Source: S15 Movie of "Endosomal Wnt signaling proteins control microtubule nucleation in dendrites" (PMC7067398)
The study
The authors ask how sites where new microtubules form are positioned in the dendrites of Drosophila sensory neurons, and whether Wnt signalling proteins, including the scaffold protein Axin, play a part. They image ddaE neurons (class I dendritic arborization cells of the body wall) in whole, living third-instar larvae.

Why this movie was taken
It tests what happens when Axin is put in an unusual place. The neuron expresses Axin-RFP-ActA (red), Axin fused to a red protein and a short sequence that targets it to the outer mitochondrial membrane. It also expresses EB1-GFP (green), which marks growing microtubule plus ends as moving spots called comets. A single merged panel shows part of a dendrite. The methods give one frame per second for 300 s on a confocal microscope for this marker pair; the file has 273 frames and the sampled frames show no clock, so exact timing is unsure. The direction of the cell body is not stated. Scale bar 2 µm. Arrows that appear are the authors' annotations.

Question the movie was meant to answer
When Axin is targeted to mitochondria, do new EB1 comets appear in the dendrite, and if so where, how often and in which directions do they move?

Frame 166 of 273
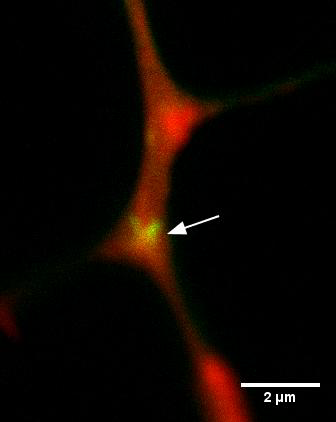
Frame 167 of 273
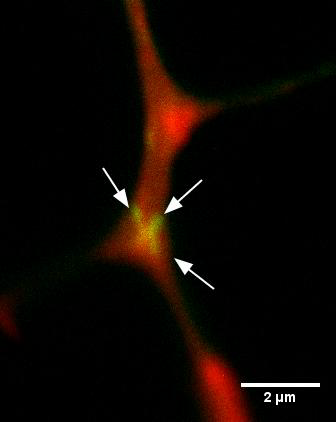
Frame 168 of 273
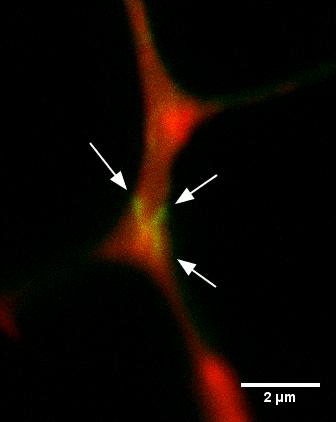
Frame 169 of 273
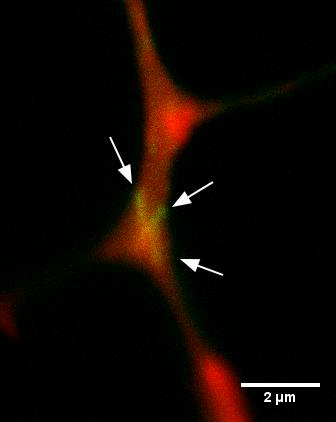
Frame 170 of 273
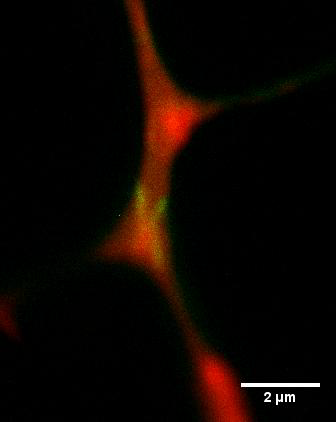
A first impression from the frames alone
Three plus ends start almost together at one Axin-rich site and leave in opposed directions. Seen: EB1 is diffuse at the lower focus through frame 161. It forms one compact patch at frames 162-164, forks by 166 and has three arms by 167. One arm climbs past the upper branch, one runs down the neck into the swelling, and one stops in the mid-shaft. No comet is seen approaching beforehand. Inference: several nucleators fired nearly in synchrony without a fixed orientation. The patch brightens for about four frames before the arms separate, so the starts may share a trigger. Alternatives are severing followed by regrowth of the cut ends, or tips entering focus, since the shaft dimmed slightly at frame 161. The authors' arrows mark this event. What remains unexplained is its near-synchrony and number, not its existence.

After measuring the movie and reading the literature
Three microtubules start together at one Axin-rich spot
In one event in one fly dendrite with Axin forced onto mitochondria, three growing microtubule tips appear within a few frames at one branch point and leave in different directions, as the authors themselves describe and mark with arrows.

A growing microtubule carries EB1 at its tip. Here Axin was forced onto mitochondria to ask whether they become places where microtubules start. The first reader saw three tips start almost together at the lower branch point.

The observation holds, as one event in one movie. Site contrast is at baseline to frame 161, then climbs about eightfold by 166. One patch forks at 165-166 and has three arms by 167. One arm climbs at 0.17 µm per frame and leaves the top near frame 205; one descends at 0.15 µm per frame into the swelling. Their paths run back to the site at about frames 161 and 164. The patch holds about as much EB1 as a few ordinary comets.

Several measurements qualify it. The third arm does not simply stop: it slows, fades by frame 183, and EB1 reappears there at 191-193 and advances about 0.3 µm, probably the same microtubule resuming. The site is out of focus in frames 157-161 and sharpens exactly at onset, and a faint spot is there at 153-156. The true starts may lie anywhere in about frames 157-167. Focus alone is unlikely to make the event: an equal refocus at 145-146 barely changes the site, and no comet approaches in frames 146-156.

The red Axin image is one still repeated through the film: it varies by 0.4%, against 16-19% for red in two sister movies, and does not move when green shifts. The movie shows where Axin was once, not where it was at the event.

The cause is untested: nothing here images gamma-tubulin or the lattice, and there is no ActA-only control. Several nucleations at one site are the best reading (about 70%), given the paper's gamma-tubulin and spawning data. Regrowth after severing or rescue remains possible (about 15%). The suggested shared trigger is not supported: a single comet at the same branch point also glows as a spot for about three frames before it elongates, and the timing rests on one event chosen as rare.

The source paper reports exactly this. Its legend says multiple microtubules come off mitochondria 'at the same time' and three comets leave in an 'aster-like' pattern; the Results call such events rare. Ectopic Cnn scaffolds that organise asters are also known in fly eggs.

What would add something is the spread of intervals between starts per site, with ActA-only controls.

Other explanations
1. Tips coming into focus, about 10% as the whole explanation. For: the site is blurred in 157-161 and sharpens at 162. Against: an equal refocus at 145-146 (neck 36 to 20 px) raises site contrast only from 5.6 to 12.6, versus 64 here; signal rises for several frames after focus is restored; in-focus frames 146-156 show no comet; all tips diverge from one point. Focus can still hide an earlier onset.
2. Severing with regrowth, or rescue of short stubs, about 15%. For: no lattice label; a faint spot precedes the event; the third arm seems to pause and restart; the paper names severing as a parallel source. Against: needs several cuts or rescues, oppositely oriented, at one point and time.
3. One arm is a growing minus end, about 4%. For: EB1 can mark these, and the authors exclude them in their endosome assay. Against: the long arms have similar speeds (0.17, 0.15 µm/frame) and look like other comets in the kymograph (by eye).
4. Noise, compression or splice, <1%: followed for about 40 frames.

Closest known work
Nearest: PMC7067398 (source, opened): same event, number, simultaneity and aster-like directions. Left over here, all minor: start-time estimates, EB1 amount, the pausing third arm, the focus change at onset and the frozen red channel.
PMC8164090 (opened by passages): Cnn-T and Cnn-C(delta1-77) scaffolds recruit gamma-TuRC and organise asters in Drosophila eggs; it says Cnn-T recruits gamma-TuRC to sperm mitochondria, citing Chen 2017 (PMC6147254, not opened). Same: an ectopic scaffold becomes a nucleation site; differs: not Axin, not dendrites.
PMC7394546 (opened by passages): comets emerge sequentially from the same somatic Golgi stack in class I neurons; differs: sequential, soma, no ectopic Axin.
PMC11703082 (opened by passages): more branch-point spawning when epithelial Wnts are overexpressed; the passages found mention no multiple start.

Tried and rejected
Patch phase as a sign of a shared trigger: rejected, a single start at frames 54-59 does the same. Surplus EB1 in the patch: not needed, the integral is within a few comets. Refocus alone: unlikely, by the 145-146 comparison. Using red to judge drift, focus or Axin movement: impossible, it is a frozen still. A check printed nothing; its test was repeated as a check. The chance figure is a rough Poisson estimate, not a test.

